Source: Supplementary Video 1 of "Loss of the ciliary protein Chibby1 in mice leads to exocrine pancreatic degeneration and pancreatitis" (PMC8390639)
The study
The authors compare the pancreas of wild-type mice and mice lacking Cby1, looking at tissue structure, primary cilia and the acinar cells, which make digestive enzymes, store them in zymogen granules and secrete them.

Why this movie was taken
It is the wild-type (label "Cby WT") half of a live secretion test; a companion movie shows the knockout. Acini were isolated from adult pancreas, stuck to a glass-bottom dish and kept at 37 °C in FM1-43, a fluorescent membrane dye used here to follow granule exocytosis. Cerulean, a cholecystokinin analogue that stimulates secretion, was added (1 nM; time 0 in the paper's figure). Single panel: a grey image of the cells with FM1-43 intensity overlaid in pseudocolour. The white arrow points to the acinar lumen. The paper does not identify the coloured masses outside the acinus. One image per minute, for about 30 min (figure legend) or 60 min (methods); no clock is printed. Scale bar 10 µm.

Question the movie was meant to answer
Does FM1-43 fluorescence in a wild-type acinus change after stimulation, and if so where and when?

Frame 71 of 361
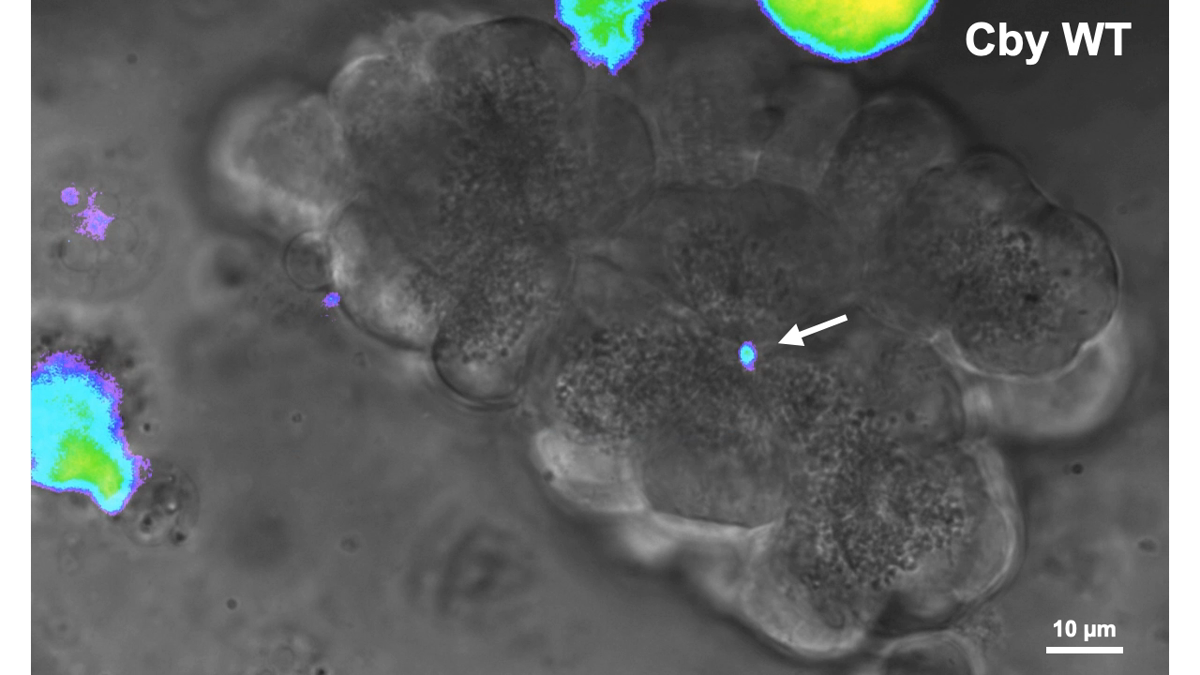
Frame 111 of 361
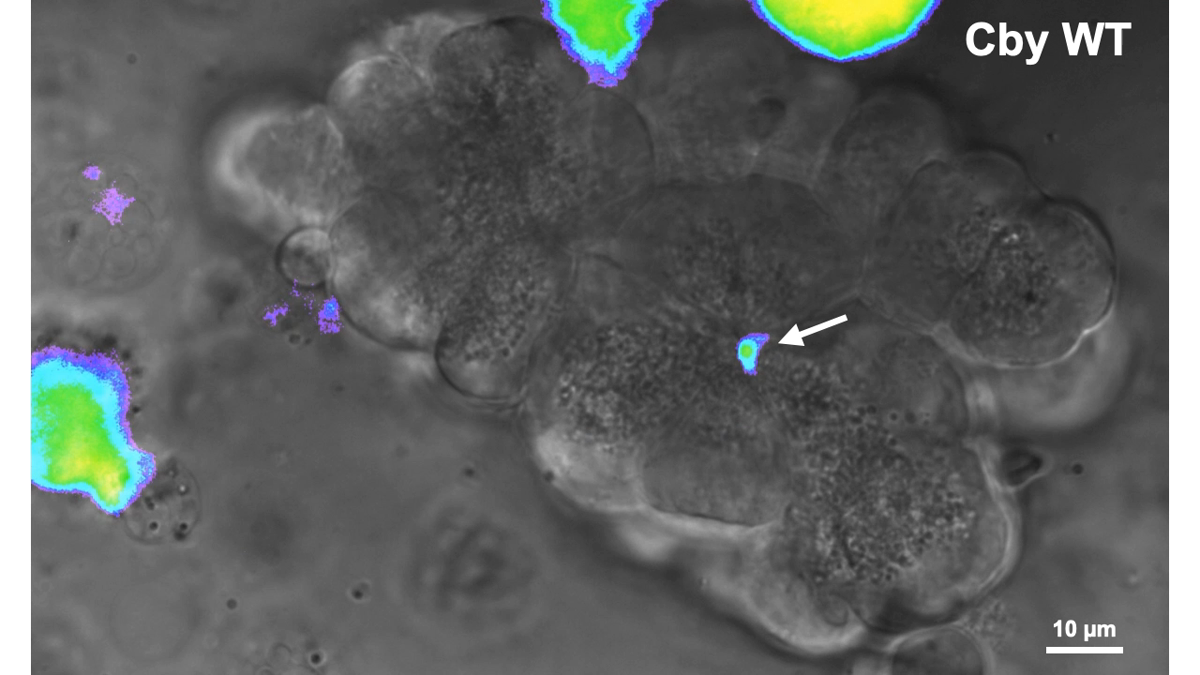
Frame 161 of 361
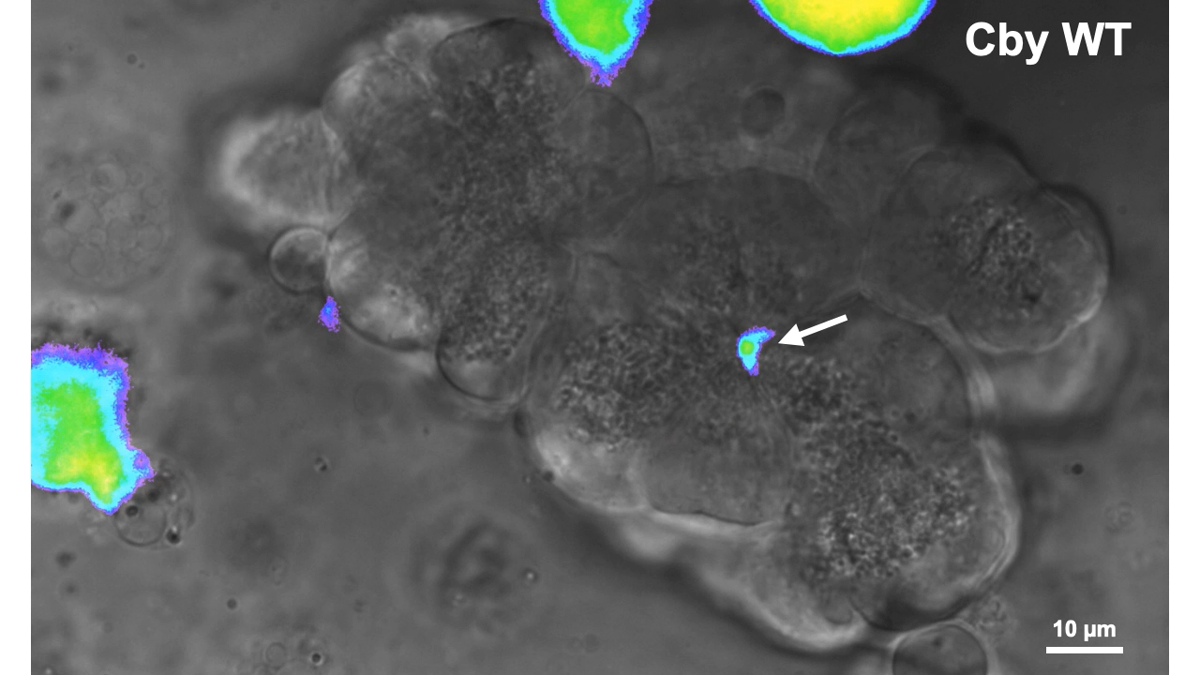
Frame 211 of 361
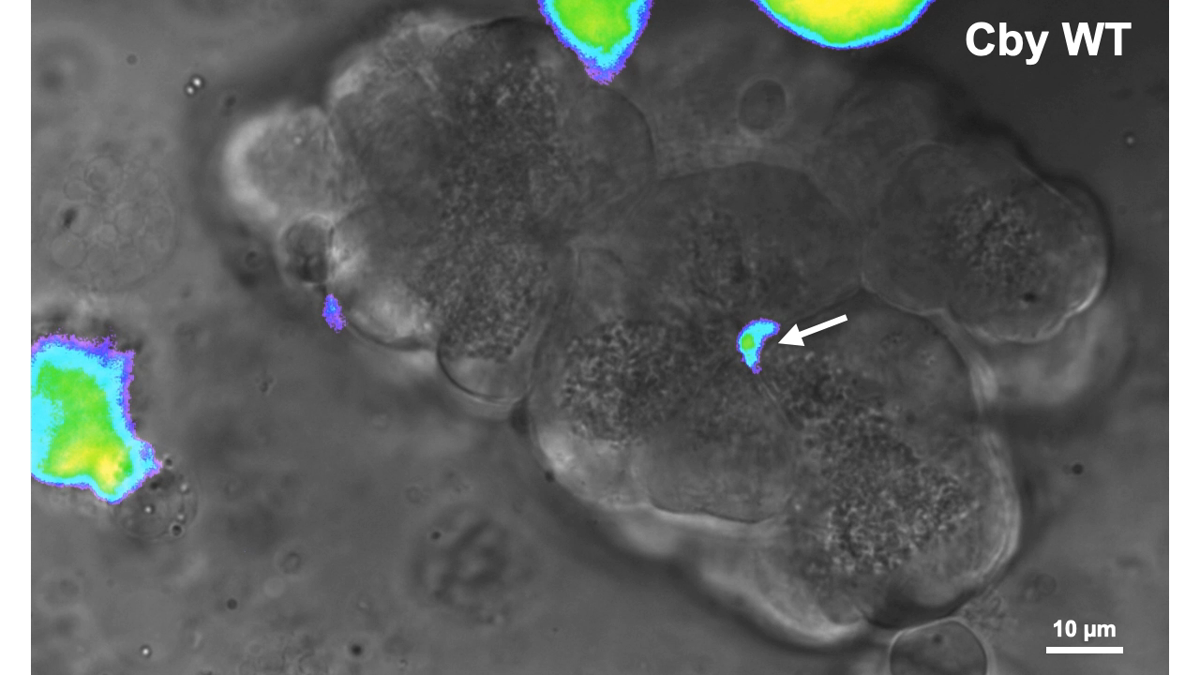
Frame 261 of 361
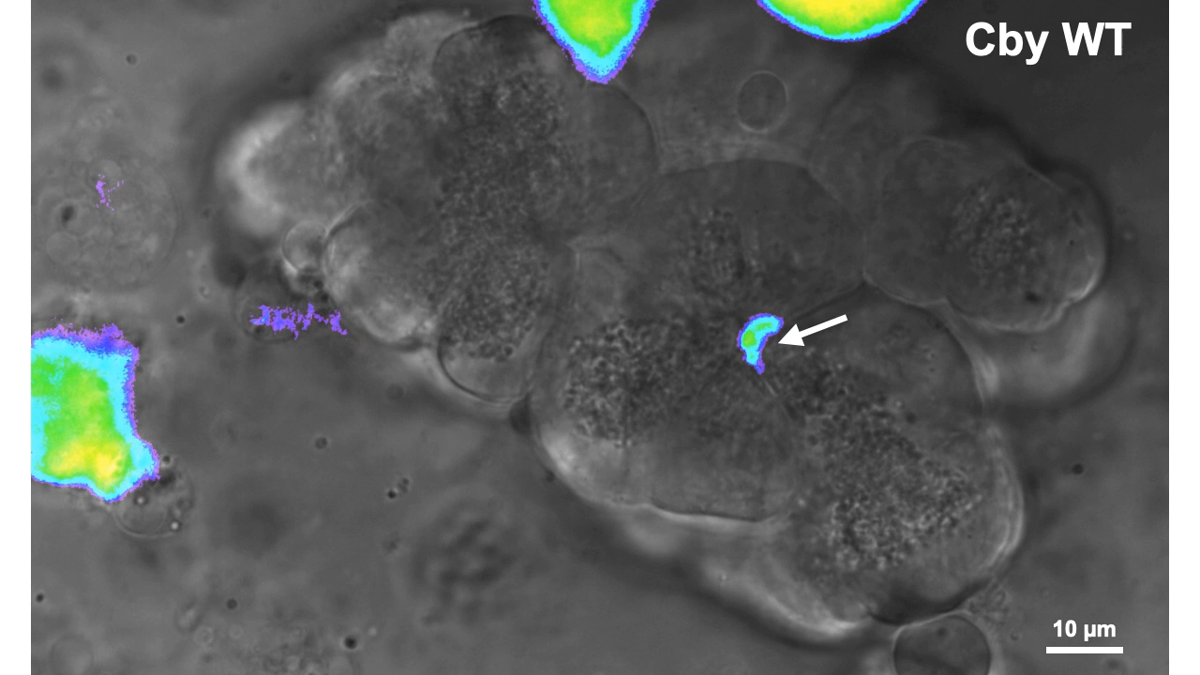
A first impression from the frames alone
Luminal FM1-43 extends over minutes along a cleft only a few micrometres long, and the arm catches up with the core. Seen: the label starts as one spot, gains an arm at about 9 min, and the arm lengthens and brightens until about 26 min, while the core, brightest around 9-10 min, does not keep rising and ends near the level of the arm. Established: a small dye diffusing freely in water or in a membrane should cross a few micrometres in seconds. Inference: free dye diffusion along an already open cleft fits poorly with this pace. Slow opening of the lumen, successive fusions along it, or dye-binding secreted material moving slowly along it would fit better. The core-to-arm shift may reflect redistribution as well as local addition. A gradual threshold crossing or focus drift could mimic a moving front.

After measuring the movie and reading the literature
Secretion dye lights one cavity unevenly over minutes
In the single normal pancreatic acinus filmed, a membrane dye lit one point of the secretion cavity within about a minute and a side branch a few micrometres away only from about nine minutes; the change is more than a display effect, but a focus change was not excluded and the cause is untested.

First the limits: this is one lumen, in one acinus, in one wild-type movie. The decisive focus test (a z-stack) cannot be run, and the nearest substitute went partly against me.

A pancreatic acinus empties its granules into a small shared cavity. Here the dye marks one point of it within about a minute of image 0, then a side arm and an opposite leg. The movie holds 37 images, about one per minute, each repeated ten times. After registration, the label is a compact spot through image 8. The arm appears at image 9 and reaches about 4.6 µm from the core by image 15. Arm area rises from 0.1 to 7.4 µm2 between images 8 and 26.

A display effect alone would not change the shape at fixed core brightness. At images 12 and 24 the core is equal (170, 172) while the outer arm goes from 9 to 85, and three of three debris masses keep their outlines (overlap 0.91-0.97, lumen 0.68). An earlier comparison, images 7 and 36, is less clean because a debris mass also changes shape.

Against a biological reading, the acinus's own brightfield texture correlates only 0.58 between images 12 and 24, while the knockout acinus gives 0.82. Tilt or refocus of the acinus therefore remains a strong rival (about 35%). Debris also brightens at 7-9, 19 and 26, coinciding with the arm's appearance and its largest steps, although the arm also grows at images 10-16 when left debris is flat at its ends.

Parts of the description fail. The core peaks at images 15-19, not 9-10, and fades only after 31. The leg opposite the arm also fills, so there is no single front.

The cause is untested. Free diffusion would be much faster, but this does not require slow transport: FM1-43 brightens where membrane is added. Granule fusions at different places and times would suffice, and I put this at about 45%. A weak pale zone near the arm before labelling (images 1-8, absent by this measure at image 0) only hints that the cavity already existed.

The knockout movie has no luminal label (37 of 37 images), so spreading cannot be tested there. The paper reports only increased luminal fluorescence, though Fig. 8B at 15 min shows the arm. The nearest paper opened describes sequential fusion within seconds. What is left is a single-example, minutes-scale labelling order, worth checking with a z-stack and an inert luminal dye.

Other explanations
1. Focus or tilt of the acinus, about 35%, alone or as a large part. For: texture correlation 0.58 for images 12-24 and 0.31-0.55 for 7-36, against 0.82 and 0.85 in the knockout (patches and masking differ, so only a rough comparison); drift up to 18 px and back; the core dims at images 32-36 as the tissue moves, while the outer arm barely changes. Against: debris outlines hold at images 12-24, though debris lies elsewhere and cannot report tilt of the acinus; the arm also grows over images 11-16, where texture correlates 0.81.
2. Slow opening or widening of a closed arm, about 12%. For: the label widens as well as lengthens. Against: a weak pale zone near the arm beforehand.
3. Dye-binding secreted material creeping along, or dye moving from core to arm, about 7%. For: late core dimming while the arm persists. Against: the arm grows at images 10-24 with no core loss; the opposite leg fills too.
4. Pure threshold, gain or colour-map artefact: excluded as sole cause for this lumen, but field-wide steps exaggerate the jumps at 9, 19 and 26.
5. Free diffusion in an open cleft as the rate-limiting step: poor fit (about 3.2 µm in 12 min implies roughly 0.007 µm2/s, inference). This does not call for a new transport process: dye may be present throughout and brighten only where membrane is added.

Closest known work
Nearest opened: PMC3355174 (passages). Same: CCK-driven exocytosis at the apical lumen of mouse acini, with later fusions onto earlier ones. Differs: fluid-phase SRB with two-photon imaging, fusion latencies of seconds; no minutes-long, uneven filling of one lumen in the passages read. Left as new: only the minutes-scale order of labelling along one lumen, n = 1, cause untested.
PMC9406838 (review, opened at passages): compound exocytosis, pores closing after a few minutes, retained content. Same: minutes-long post-fusion structures. Differs: granule and vacuole scale.
PMC10977991 (opened at passages): acinar secretion; the searched words returned no FM1-43 or lumen-filling passage.
PMC6023832, PMC10716180: search results only, not opened.
Searches gave no paper describing stepwise filling of one lumen, but they cover titles and abstracts of open papers only; earlier FM1-43 imaging papers cited by the source were not read.

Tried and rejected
Pure threshold or gain effect: rejected as sole cause by the images 12/24 comparison with debris control. Matched pair 7/36: dropped as main evidence, because a debris mass changes shape there too. Drift: arm persists after registration. 'Core brightest at 9-10 min': rejected. One-way front: rejected, the opposite leg fills. Knockout texture as focus control: came out against my reading (0.58 wild type versus 0.82 knockout). Signal conservation: not testable, since the colour scale is ordinal and sub-threshold signal is hidden.

